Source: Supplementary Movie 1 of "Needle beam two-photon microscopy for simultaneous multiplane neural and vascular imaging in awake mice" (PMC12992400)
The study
The authors add a diffractive optical element to a two-photon microscope, turning the usual tightly focused Gaussian beam (GB) into an axially stretched needle beam (NB), and use it to image vessels and neurons in mouse cortex through a cranial window.

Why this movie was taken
It records an awake, head-fixed Acta2-RCaMP1.07 mouse while air puffs are given to the whiskers on one side. Neurons express a GCaMP6 calcium indicator (green); smooth muscle cells around arterioles express the calcium indicator RCaMP1.07 (red; colours inferred from the frames). Left panel: GB illumination, no clock; whether it steps through time or depth is not stated. Right panel: NB illumination with clock, dual-plane design, two segments about 20 µm long and 100 µm apart in depth, shown overlaid in one image. NB imaging is at 6 Hz for about 60 s, covering three cycles, each of 10 s baseline, 2-4 s stimulation and 8 s afterwards. Scale bar 50 µm.

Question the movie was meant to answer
Do neuronal calcium, smooth muscle calcium and vessel diameter change during whisker stimulation, and if so where and when?

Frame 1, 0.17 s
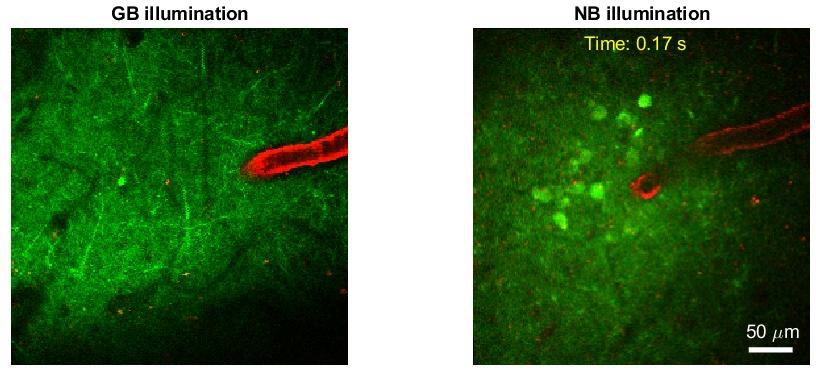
This is a neurovascular unit in awake mouse cortex: neurons and the arteriole that supplies them. Calcium in the arteriole's smooth muscle activates myosin light-chain kinase and holds the wall partly contracted. From other work, active neurons, partly through astrocytes and endothelium, release signals such as nitric oxide, prostaglandins and potassium. These lower muscle calcium, so the wall relaxes and blood flow rises within about a second. The whisker puffs will test that chain: GCaMP6 should rise in responding neurons, then RCaMP1.07 should fall as the lumen widens.

The needle beam overlays two depths. RCaMP1.07 outlines both walls of an arteriole running along the shallow plane, and nearby it marks a ring roughly 25–30 µm across around a dark lumen. The ring is probably the same vessel, cut across after it dives as a penetrating arteriole. About a dozen neuronal cell bodies lie beside it, probably in the deeper plane, since the Gaussian view shows mainly fine processes and neuropil around the horizontal segment.

At 0.17 s the first baseline has just begun, so the tissue is unstimulated. A few somata are already brighter, from spontaneous firing or stronger indicator expression; one frame cannot separate these. The ring's incomplete outline probably reflects an oblique cut or uneven labelling, and its present width is the reference for resting tone.

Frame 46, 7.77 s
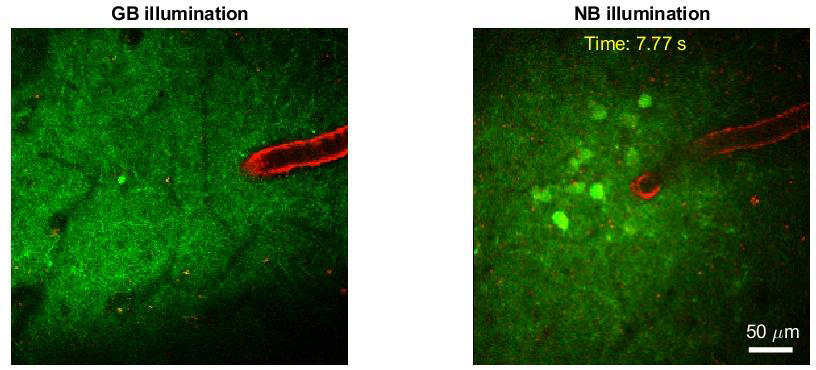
Before any scheduled puff, single cortical neurons fire spontaneously and the arteriole's tone wavers. Somata light up and fade within a second or two, mostly alone. One cell below the arteriole ring is bright near 5.2 s but faint 1.3 s either side, and another far from the main group appears only near 3.9 s. The cell at the lower edge of the group has brightened since the start and fluctuates, so its signal reflects activity as well as expression. Bursts of spikes probably open voltage-gated calcium channels, and pumps then clear the calcium.

In the needle-beam view, RCaMP1.07 in the shallow walls dips by 15–20% near 2.7 and 6.1 s. Each time the lumen widens within about 0.7 s, from about 13 to 16 µm, then narrows. Calcium falling first and the wall yielding after is what spontaneous vasomotion would produce; in other mouse cortex, smooth muscle calcium also runs opposite to diameter (PMC8294852).

The Gaussian lumen opens from about 10 µm to nearly 18 µm, so this panel steps through time. Slight tissue movement until about 2.7 s may contribute, and probably explains why its fine processes fade early. Its swings do not match the needle-beam ones, so it is probably a separate run.

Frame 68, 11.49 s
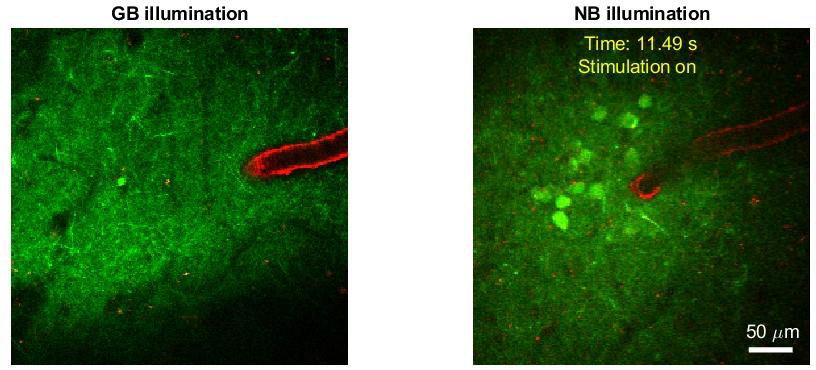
The whisker puff has begun, and first some neurons and then the arteriole's smooth muscle respond within about a second. A soma beside the bright cell at the lower edge of the group brightens almost at onset and is strong by 10.81 s. A thin process just below the arteriole ring, probably a dendrite, is faint at 10.3 s and stands out by 11.49 s, when the upper soma just below the topmost one also lights up. Most others barely change, consistent with the sparse sensory responses known in upper cortical layers. Thalamocortical input probably drives the spikes, although puff-evoked arousal could contribute. The lower-edge cell peaked near 8.5 s, before stimulation, so that flare was spontaneous.

In the needle-beam view, RCaMP1.07 in both shallow walls starts to fall near 10.6 s and is about 38% below rest at 11.49 s, while unresponsive somata keep their brightness. The lumen begins to widen near 11 s and has gone from about 13 to 17 µm. Muscle calcium is probably dropping, so myosin is less phosphorylated and the wall yields. The penetrating ring also dims and is just starting to widen.

The Gaussian RCaMP1.07 dims too, but its lumen has not opened and its image shifts slightly, so movement may contribute there.

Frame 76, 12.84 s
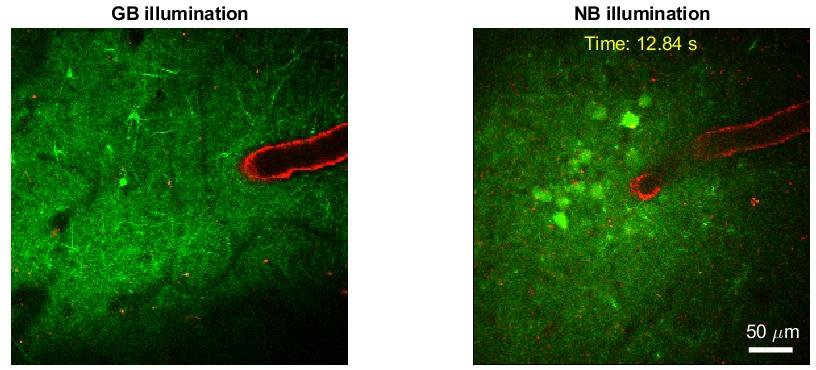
The arteriole reaches its widest while its smooth muscle is already regaining calcium. In the needle-beam view the shallow lumen peaks near 12.5 s at about 19 µm, against 13 µm at rest, and the penetrating ring widens by about 8%. RCaMP1.07 is lowest at about 11.5–12.0 s, then climbs to slightly above rest by 12.84 s, with the wall still stretched. Stretching and thinning of the wall therefore cannot explain the earlier dimming; a true fall in muscle calcium is the better reading. Contraction lags because myosin must be phosphorylated again before the muscle can pull the wall in.

In the Gaussian view the lumen broadens from about 18 to 24 µm by 12.84 s, with RCaMP1.07 lowest near 12.3 s. Its fixed specks dim as well, so part of that fall is movement.

The puff ended near 12.1 s, and neuronal responses diverge. The upper soma brightens strongly through about 12.16 s and stays bright, suggesting continued spiking or slow calcium clearance. The soma beside the lower-edge cell dims, and the process below the ring largely fades by 12.84 s. A short process farther away, on the far side of the ring, is visible by 12.84 s.

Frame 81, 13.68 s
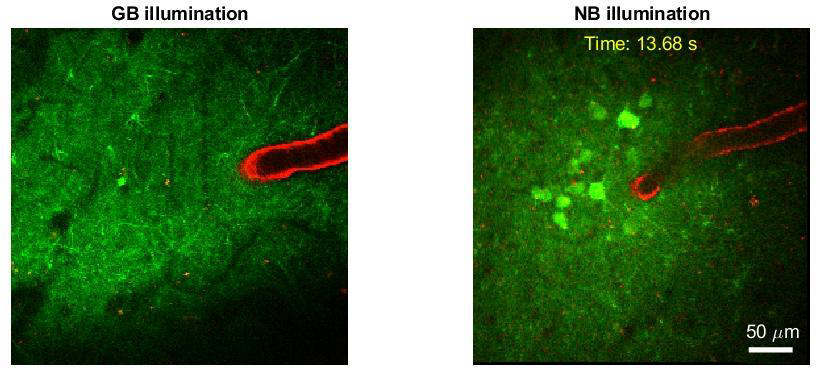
Smooth muscle calcium overshoots its resting level and the arteriole starts to close, as a second wave of neuronal activity appears after the puff. In the needle-beam view, RCaMP1.07 in the shallow walls rises to nearly 30% above rest by 13.68 s while the lumen shrinks from about 18 to 16 µm; the ring brightens and begins to narrow too. Calcium climbing ahead of the narrowing fits muscle rebuilding force once the dilator signal fades. In the Gaussian view the lumen stays near 23–24 µm, but its RCaMP1.07 is recovering towards rest and thickens at the segment's blunt end. The two runs thus show the same order at different speeds.

The soma just beside the penetrating ring is dim until about 13.34 s, then brightens sharply by 13.68 s; the soma beside the lower-edge cell brightens again, less strongly. A rise this fast suggests a spike burst opening voltage-gated calcium channels. More than a second after the puff, it could be spontaneous, a response to the stimulus ending, or arousal-related. The tissue shifts sideways by a micrometre or two at about 13.5–13.9 s, as body movement would cause, which favours arousal. The upper soma stays bright.

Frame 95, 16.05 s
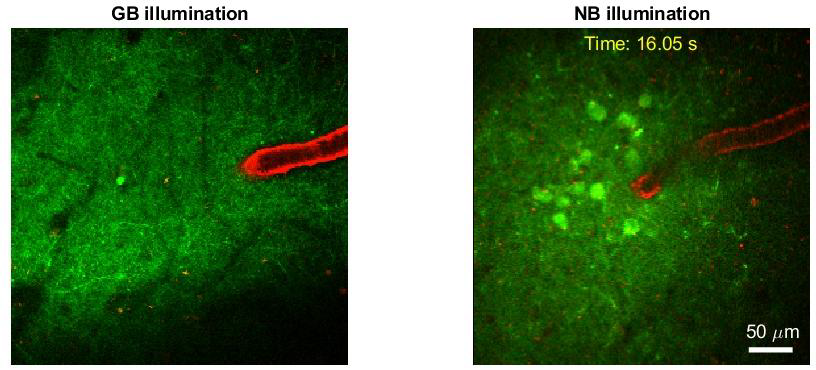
The arteriole closes beyond its resting width, with smooth muscle calcium still raised. In the needle-beam view the shallow lumen is back to about 13.5 µm by 14.5 s and slightly below rest, near 11.5 µm, at 16.05 s. RCaMP1.07 there stays well above rest through 14.5 s and is still about 10% high at 16.05 s. In the Gaussian view the lumen slims from 23 to 12 µm, against 18 µm before the puff, with RCaMP1.07 about 20% above rest. The penetrating ring is also a little narrower than before the puff. Raised calcium with a narrowed lumen indicates active constriction, not merely an end to dilation, probably as vasodilator signals disappear and stretched muscle pulls back. Slight movement in the Gaussian view could exaggerate its part.

Neuronal activity passes between cells rather than ending. A small soma at the upper left flares at about 14.5 s, and thin processes below the ring, probably dendrites, flare around 14.0–14.5 s and fade. A short process just below the upper soma then brightens to about 15.9 s as that soma dims, probably as its firing slows and pumps clear calcium. By 16.05 s the cell below the ring brightens abruptly, about four seconds after the puff ended, so this is probably spontaneous firing.

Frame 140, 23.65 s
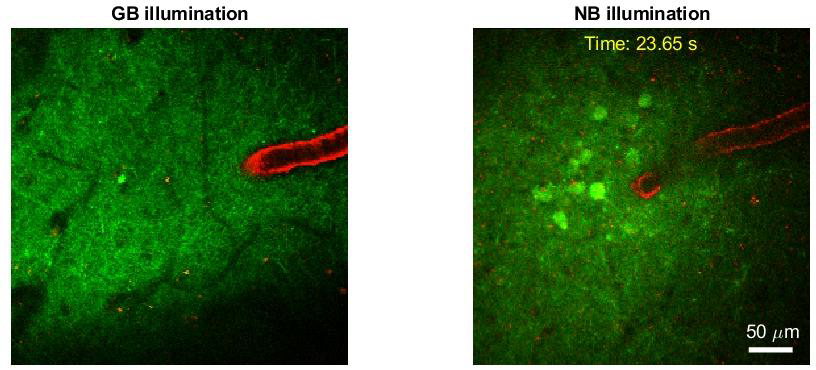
The neurovascular unit returns to rest from its post-puff constriction. In the Gaussian view the arteriole is narrowest near 17 s, at about 11 µm, then reopens to nearly 18 µm by 20 s, close to its pre-puff width, and drifts to about 16 µm by 23.65 s. RCaMP1.07 stays high until about 17.5 s and then declines, so muscle calcium and tone appear to fall together. In the needle-beam view RCaMP1.07 is back near rest by 18.5 s and the ring regains its width by about 20 s. Small dips in calcium near 19.3 and 21.8 s, each followed by a slight widening, suggest that low-amplitude vasomotion resumes.

The neurons quieten one by one. A middle-group soma flares at about 17 s and fades over two seconds. The upper soma has faded into the background by 18.58 s. The cell below the ring is bright to 17.4 s, dims, flares again at 19.76 s and is nearly lost by 23.65 s. Its repeat without a scheduled puff supports spontaneous bursts, each followed by calcium clearance. The soma beside the ring stays bright, probably from continued firing or strong indicator expression. The slight widening near 19.8 s coincides with the flare rather than following it, so a single-cell cause is not supported.

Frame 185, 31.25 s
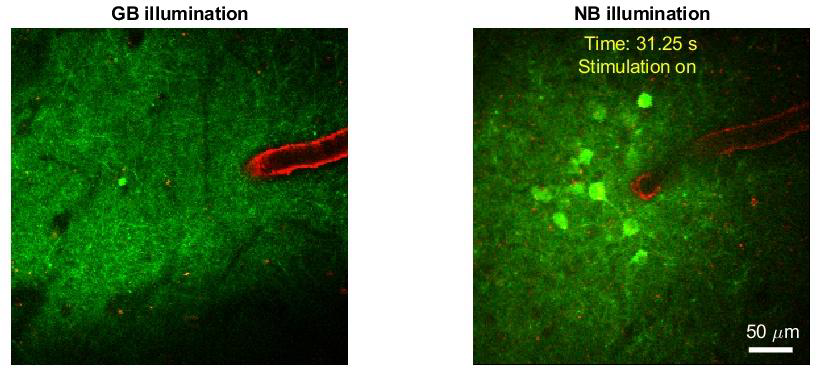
The second puff meets a cortex that is already active, and smooth muscle calcium falls again. During baseline, two somata in the upper and middle group brighten by 26.18 s and the upper soma by 27.53 s. Then, at about 28.0–28.7 s, a shared burst lights the topmost soma, the soma beside the ring, the soma beside the lower-edge cell, and the cell below the ring with a neighbour farther below. The soma beside the ring had dimmed beforehand, so its signal reflects changing activity. The cells may share input. No dilation follows: the needle-beam lumen stays near 13 µm, so a brief burst in these cells is not enough to relax the arteriole.

The cell below the ring and its neighbour fade by 29.9 s, then brighten again from about 30.8 s, the neighbour more strongly, with the puff on. Sensory input may have recruited them, but their unstimulated flare leaves coincidence possible.

Needle-beam RCaMP1.07 starts to fall near 30.8 s, about when these somata light up, and is some 30% below rest by 31.25 s; the shallow lumen has just begun to widen, from 13 to 15 µm. In the Gaussian view RCaMP1.07 dims slightly and the lumen has not opened.

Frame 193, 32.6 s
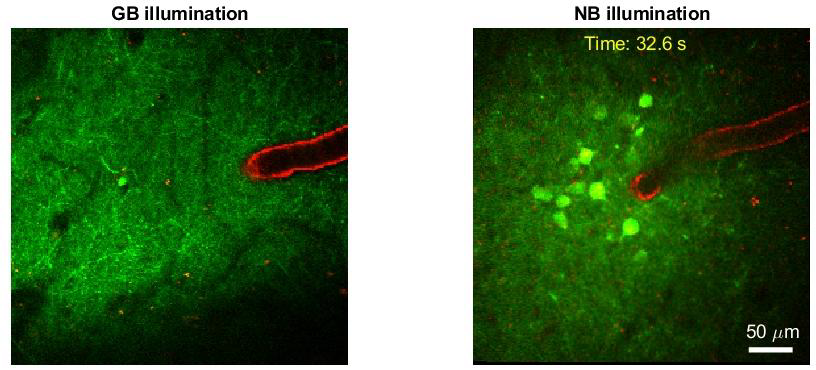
The arteriole dilates again in both planes as neuronal calcium peaks and smooth muscle calcium turns upward. In the needle-beam view the shallow lumen reaches nearly 19 µm at 32.1–32.3 s, against 13 µm at rest, about two seconds after puff onset and around its end near 32.1 s. The penetrating ring widens by about 10% by 32.6 s. RCaMP1.07 is lowest near 31.6 s, about 30% below rest, and is back slightly above rest by 32.6 s with the vessel still wide. This repeats the first trial: calcium falls first, the wall gives way, and calcium recovers before the wall does. Vasodilator signals probably cause the fall. The Gaussian lumen broadens from 18 to nearly 24 µm with RCaMP1.07 about 25% low, though movement adds to the dimming there.

The cell below the ring and a middle-group soma brighten most around 31.8–32.1 s; thin dendrites stand out beside the former, consistent with calcium entry during spiking. The soma beside the lower-edge cell brightens from about 31.1 s, as it did in the first puff, making it the likeliest sensory responder so far. A short process below the upper soma strengthens by 31.76 s and persists, as does a fine process beside a small cell in the Gaussian view. The neighbour farther below fades by 32.6 s, so its response is briefer.

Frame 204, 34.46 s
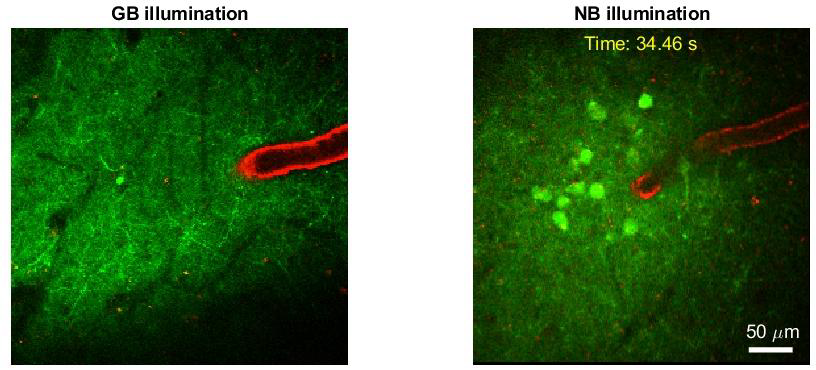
The arteriole's second dilation reverses as smooth muscle calcium rises above rest. In the needle-beam view the shallow lumen shrinks from 18 to 12 µm by 34.46 s, slightly below its resting 13 µm, while RCaMP1.07 climbs to about 20% above rest. The penetrating ring returns to its resting width and its RCaMP1.07 also overshoots. In the Gaussian view the lumen peaks near 33.1 s at about 24 µm and is back to 18 µm by 34.46 s, with RCaMP1.07 about 25% above rest and thicker wall bands. Two depths and two views therefore agree: dilator signals wane, calcium re-enters the muscle and the wall shortens. Slight movement may still affect the Gaussian brightness.

Neuronal calcium declines unevenly. The cell below the ring and the brightest middle-group soma dim steadily, probably as firing slows and pumps clear calcium. The topmost soma stays bright. Activity also moves elsewhere: a branched process below the Gaussian arteriole flares near 33.6–34.1 s, then fades, while a small upper-left soma, and a cell with a thin process on the far side of the ring, brighten by 34.46 s. These late signals are probably spontaneous or arousal-related.

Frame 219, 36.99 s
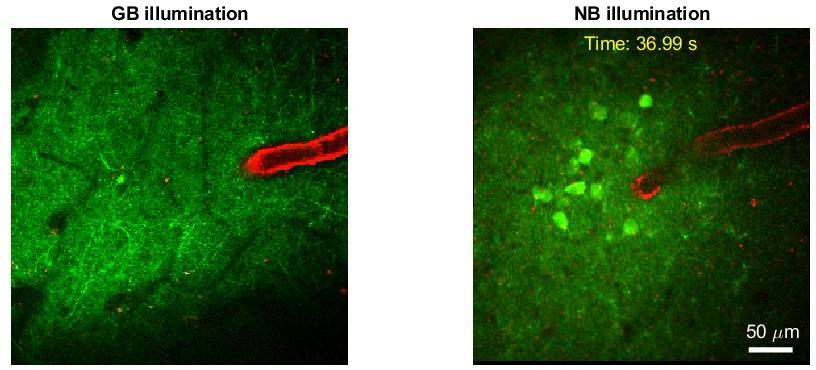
The neurons fire a shared burst and the arteriole relaxes slightly after it, while the Gaussian run shows post-puff constriction. At 34.97 s, nearly three seconds after the puff ended, several somata brighten together: the cell below the ring, with a process at its base, the lower-edge cell and some upper cells, along with nearby neuropil. Most of this signal fades over the next second, as expected when calcium is cleared. Shared input, perhaps from whisking or arousal, could drive it; the field is shifting slightly at this time, as in a moving mouse.

In the needle-beam view RCaMP1.07 in the shallow walls dips about 15% below rest near 35.6 s, and the lumen widens from 12 to about 15 µm near 36.2 s, with a small widening of the ring. That is about a second after the burst, so the neurons may have driven it, but spontaneous vasomotion could do the same.

The Gaussian lumen narrows from 18 to about 10 µm by 36.99 s, well below its pre-puff width, with RCaMP1.07 raised by up to a third. As after the first puff, recovering muscle overshoots into constriction.

A middle-group soma then brightens alone by 36.66 s and stays bright, while the cell below the ring dims.

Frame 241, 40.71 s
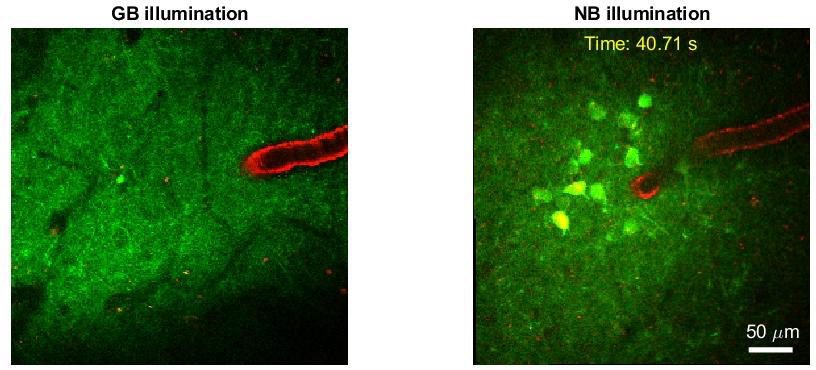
The neurons fire a second, larger shared burst well after the puff, and the arteriole dilates in both planes about a second later. By 37.67 s several middle-group somata, the lower-edge cell, the cell below the ring and its farther neighbour have brightened together. At 38.18 s thin dendrites stand out, including one running from the soma beside the ring to the cell below it. Arousal or whisking could supply common input, and slight tissue displacement continues. The farther neighbour fades first and the cell below the ring more slowly, probably as firing slows and calcium is cleared.

In the needle-beam view RCaMP1.07 in the shallow walls drops about a quarter below rest near 38.7 s, the lumen widens to about 17 µm near 39.2 s, and the penetrating ring widens to about 31 µm near 39.5 s before both shrink. This unstimulated dilation has the same order as the puff responses, calcium before diameter. The burst may have triggered it, though one coincidence cannot show that.

The Gaussian lumen reopens gradually from about 10 to 17 µm as its RCaMP1.07 falls, recovering from constriction.

As the third baseline begins, the soma directly above the ring, separate from the upper soma, and the lower-edge cell brighten by 40.71 s while others dim: firing is again selective.

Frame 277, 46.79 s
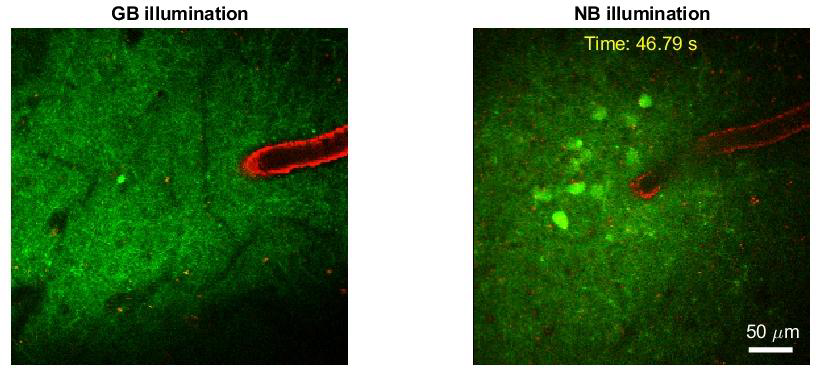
The neurons fire one more partly shared burst early in the third baseline, then quieten, while the arteriole keeps oscillating. At 41.72 s the upper soma, the soma above the ring and the cell below it are bright together. No puff is scheduled, so common input from arousal or whisking is the likely driver. The cell below the ring is nearly lost by 44.76 s, while the soma above it and the lower-edge cell fade over about five seconds. That is probably too slow for clearance after a single burst, suggesting that firing tapers as pumps remove calcium. The topmost soma dims, then flares briefly near 45.6 s, and a small soma in the middle group brightens alone by 45.78–46.79 s, so activity becomes selective again.

In the needle-beam view RCaMP1.07 in the shallow walls dips near 41.6 and 44.6 s, each dip accompanied within half a second by a small widening, and is falling once more at 46.79 s. The Gaussian lumen also swings, between about 15 and 20 µm, with RCaMP1.07 lowest just before the vessel is widest. Calcium and diameter moving in opposite directions without a stimulus fits spontaneous vasomotion. The oscillation outlasts the burst, so the muscle may generate it itself.

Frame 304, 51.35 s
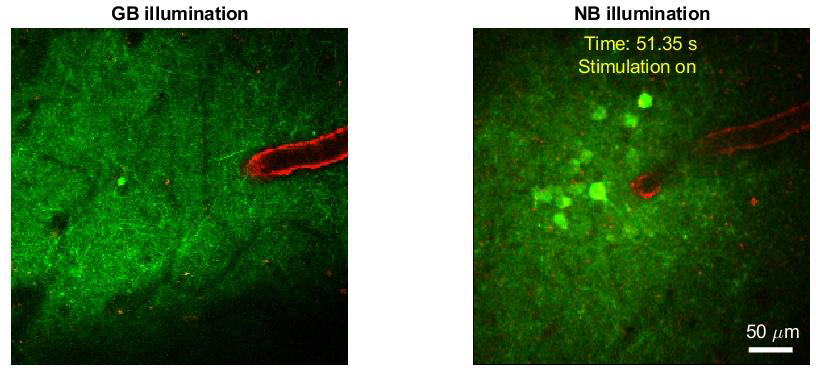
The arteriole dilates spontaneously before the third puff, and the puff then reaches neurons that have already begun another shared burst. Needle-beam RCaMP1.07 is lowest near 47.3 s, about a quarter below rest; the shallow lumen reaches 16–17 µm near 47.8 s and the ring widens too, then both recover. The imaged neurons are quiet just then, so local bursts are not required for dilation.

By 49.16 s, still before the puff, the soma beside the ring, the left-group somata and the upper soma brighten. A process beyond the ring, probably a dendrite, flares at 49.83 s. The tissue shifts slightly at 48.7–49.2 s, so movement-related arousal is likely, though the mouse may anticipate the puff.

With the puff on, the soma beside the lower-edge cell lights up near 50.3 s, as it did in both earlier puffs, which makes a sensory response likely. The soma beside the ring, which had dimmed, becomes brightest and its thin dendrites stand out. The upper soma dims.

By 51.35 s RCaMP1.07 in the shallow needle-beam walls is about 20% below rest and their lumen is still near 14 µm, so calcium again leads. The Gaussian lumen has already opened from 17 to 20 µm.

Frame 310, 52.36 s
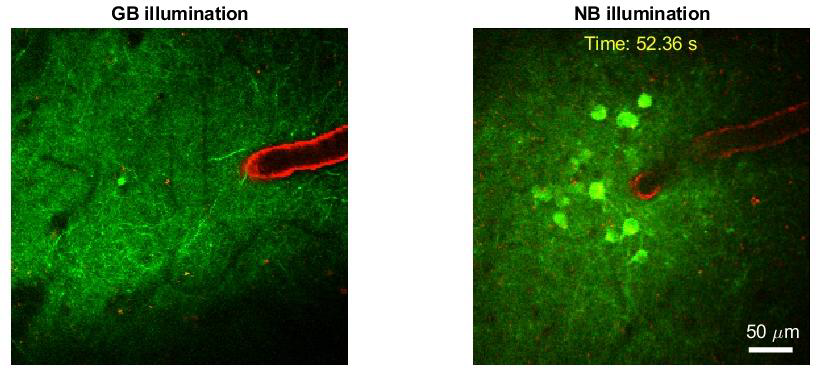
A group of neurons fires nearly together as the third puff ends, and the arteriole dilates in both planes. The upper-left soma brightens from about 51.9 s. The cell below the ring starts by 52.03 s, with the puff still on, and within about 0.3 s it is bright along with a small soma beside it, its farther neighbour and the upper soma that had dimmed. Such a fast rise fits spike bursts driving calcium entry. The cell below the ring also peaked late in the second puff, which favours sensory recruitment, although arousal could synchronise them. The soma beside the ring stays bright while its long dendrite, clearest near 51.5–51.7 s, fades.

The shallow needle-beam lumen widens from 14 to 18 µm and the ring by about 8%. RCaMP1.07 stays about a quarter below rest throughout, reaching its minimum near 52.0 s, just before the lumen peaks. Muscle calcium began falling before this group of neurons fired, so the group cannot have started the dilation; earlier sensory activity or arousal must have. The Gaussian lumen peaks near 22 µm at about 52.2 s, and its RCaMP1.07 is beginning to recover. A long process below the Gaussian arteriole brightens by 52.03 s.

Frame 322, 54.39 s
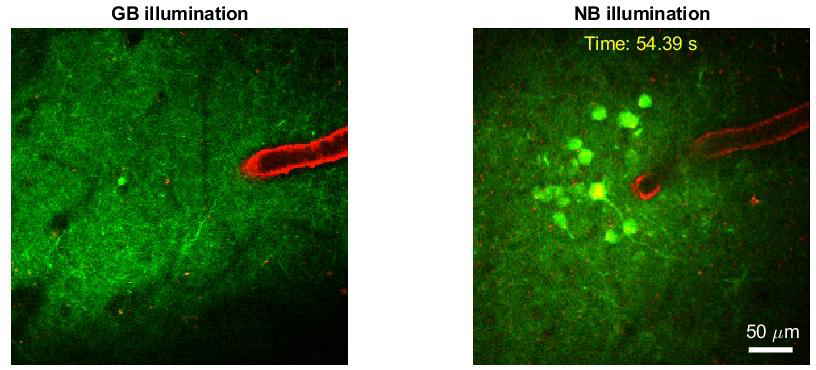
The arteriole's third dilation reverses as smooth muscle calcium rebounds, while neuronal activity moves to other cells. The shallow needle-beam lumen stays near 18 µm until about 52.8 s, then shrinks to 13 µm by 54.39 s, and the ring begins to narrow. RCaMP1.07 rises from about a quarter below rest to roughly 15% above it, leading the closure as before. The Gaussian lumen falls steadily from 22 to 13 µm, below its pre-puff 17 µm, as its RCaMP1.07 wall bands thicken and their edges become scalloped. This probably reflects smooth muscle shortening as dilator signals wane. The scalloping may be individual muscle cells bulging as they contract, or scan-line movement.

The farther neighbour of the cell below the ring fades and is nearly lost by 54.05 s, again the briefest response. Two middle-group somata brighten from 53.04 s, and a short process just below the upper soma by 53.72 s. The soma beside the ring then flares at 54.05 s, and a long dendrite stands out from it, probably as a spike burst brings calcium into both. With the puff over, these are probably spontaneous or arousal-driven.

